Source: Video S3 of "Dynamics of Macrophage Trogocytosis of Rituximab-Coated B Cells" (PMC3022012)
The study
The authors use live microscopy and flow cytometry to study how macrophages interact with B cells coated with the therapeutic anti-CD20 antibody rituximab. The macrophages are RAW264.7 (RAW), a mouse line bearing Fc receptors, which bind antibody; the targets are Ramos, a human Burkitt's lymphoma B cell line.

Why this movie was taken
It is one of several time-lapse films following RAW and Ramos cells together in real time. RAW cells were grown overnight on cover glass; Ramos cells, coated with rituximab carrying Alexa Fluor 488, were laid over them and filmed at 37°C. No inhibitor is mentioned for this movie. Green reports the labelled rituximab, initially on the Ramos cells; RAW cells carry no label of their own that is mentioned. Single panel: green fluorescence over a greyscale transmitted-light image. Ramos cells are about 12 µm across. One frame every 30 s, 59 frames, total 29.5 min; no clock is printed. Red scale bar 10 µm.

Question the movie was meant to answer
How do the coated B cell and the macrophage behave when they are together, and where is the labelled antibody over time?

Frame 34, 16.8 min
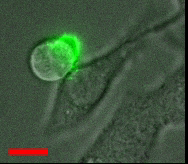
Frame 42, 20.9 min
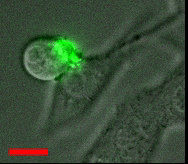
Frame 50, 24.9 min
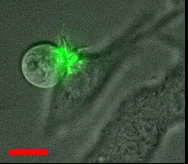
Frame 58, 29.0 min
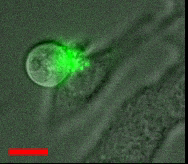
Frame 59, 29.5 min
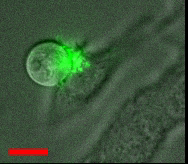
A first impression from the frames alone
The cap stays at the contact after the Ramos cell loses its polarised shape. Seen: the waist is gone and the Ramos outline is round by 24.4-24.9 min, yet most of its free surface stays poorly labelled to 29.5 min. The notes report that label respreads when a lone coated cell rounds in another film. Inference: the macrophage may replace actomyosin flow as the force holding antibody together, so target capping gives way to receptor trapping. Antibody-CD20 aggregates too large to diffuse are another explanation.

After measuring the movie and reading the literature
Macrophage contact keeps antibody patch after rounding
In one filmed B cell held by a macrophage, the antibody patch stayed mostly at the contact for the 5.5 minutes between rounding up and the end of the film, whereas a lone B cell measured in the same study spread its patch in 2-3.5 minutes; why the patch stayed was not tested.

What was not tested comes first: no film opened here blocks Fc receptors, uses Fab-coated targets, detaches the macrophage or marks its membrane. The cause of what follows is therefore inference, and the key event was seen in one cell.

A coated Ramos cell drifts in with its antibody gathered on a uropod, and a RAW macrophage takes hold there. A lobe persists to about frame 46; from frame 48 to the end the outline is round. Over these 5.5 min the dimmest part of the rim carries 5-10% of the label of the brightest, and 7-8 of 12 sectors stay below a quarter of maximum. The contact is partly clipped, so this understates the asymmetry. The cap is not perfectly held: the free rim brightens about threefold. Total green rises about 30%, so focus contributes, but a slow leak is likely.

On the lone S1 cell the rim goes from ratio 0.01 to about 0.5 in 2-3.5 min, twice, as the cell rounds. One lone cell in S2 and two in S5 do likewise by eye, the S5 cells with residual asymmetry. Aggregates that cannot diffuse therefore do not by themselves explain the held cap.

Repeats are thin. In S4, 2 of 2 Ramos gather label at the contact without an evident uropod. The measured one goes from free/contact 0.58 to about 0.2, but it was unevenly labelled before contact, first rose to 0.68, and lost a third of its total green. One captured S5 cell speaks against: it looks round with label over most of its face at frames 5-9, though the contact may lie beneath it.

The best inference is that the macrophage holds the antibody, by Fc receptor binding, ruffle wrapping and early uptake. How much green is still on the Ramos membrane cannot be told; puncta beyond its outline and the authors' arrow show that some has moved. A uropod hidden under the ruffles is not excluded. 'Replaces actomyosin flow' goes beyond the film.

The source paper holds most of this. Fig. 2C is this cell, shown round with label mostly at the contact. The text reports that label redistributes on rounding and proposes Fc receptor forces, while saying that films cannot separate the two roles. PAO, which blocks polarisation, substantially reduces interface label, so target polarity matters too. The paper does not point out that this cap outlives the polarised shape. Macrophages gathering mobile IgG at contacts is established on bilayers (PMC4789268; PMC13720194). This is a single-cell new case of a known kind, of modest interest.

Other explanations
1. Much of the late green is already in or on the RAW cell, so it cannot respread on the Ramos: about 60% that this is a substantial share (it overlaps with the best explanation). For: puncta beyond the Ramos outline from frame 32; internalised label arrowed in Fig. 2C. Against: green within the fitted circle rises. Not separable without a membrane dye.
2. Antibody-CD20 aggregates too large to diffuse, independent of the macrophage: about 10% as main cause. Against: caps with the same antibody disperse on lone cells in S1, S2 and S5. Contact-induced clustering is not excluded.
3. The uropod persists under the RAW ruffles, so the cell is not truly unpolarised: about 20%. For: single-plane wide field; the lobe was there until frame 46; PAO result. Against: round outline, no lamellipodium.
4. Too little time: about 10%. Only 5.5 min after rounding, with a leak under way.
5. Display, bleaching or focus artefact: under 5% for the asymmetry; a plausible part of the slow rise.

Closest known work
Nearest: PMC3022012 (source, opened). Same cell and images, both halves of the argument and the Fc receptor force hypothesis. Left as new: only the timed statement that one cap outlives the polarised shape, and its slow leak.
PMC4789268 (opened, passages): mobile IgG on a supported bilayer is gathered by macrophage Fcγ receptors into microclusters carried to the centre of the contact. Same: macrophages concentrate mobile antibody without target motility. Differs: artificial bilayer, no CD20, uropod or rounding.
PMC13720194 (opened, passages): IgG enrichment at macrophage-bilayer interfaces, index about 6 at 30 min; artificial bilayer.
PMC12716991 (opened, passages): target cortical tension and antibody density control trogocytosis; cap persistence not in the passages read.
PMC7010256 (opened, passages): CLL cells polarise and form uropods; no rituximab cap passage found.
Search result only: PMC5732150 (myosin 1g and CD44 capping).

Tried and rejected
Automatic circle fits for the right S4 cell drifted off it, so those numbers were replaced by hand-read circles. Automatic segmentation of the S2 lone cell failed in most frames, so S2 is used by eye; S5 also by eye. Main-film circle fits before frame 48 are undersized, because the cell was not yet round. S1 rims are segmented outlines and the main film's are fitted circles, so ratios are compared for order of magnitude only. Aggregates as sole cause are disfavoured because lone caps disperse. Bleaching is rejected for the asymmetry because the contact stays clipped while the free face brightens. Searches on CD20 capping with effector cells found no closer open paper.

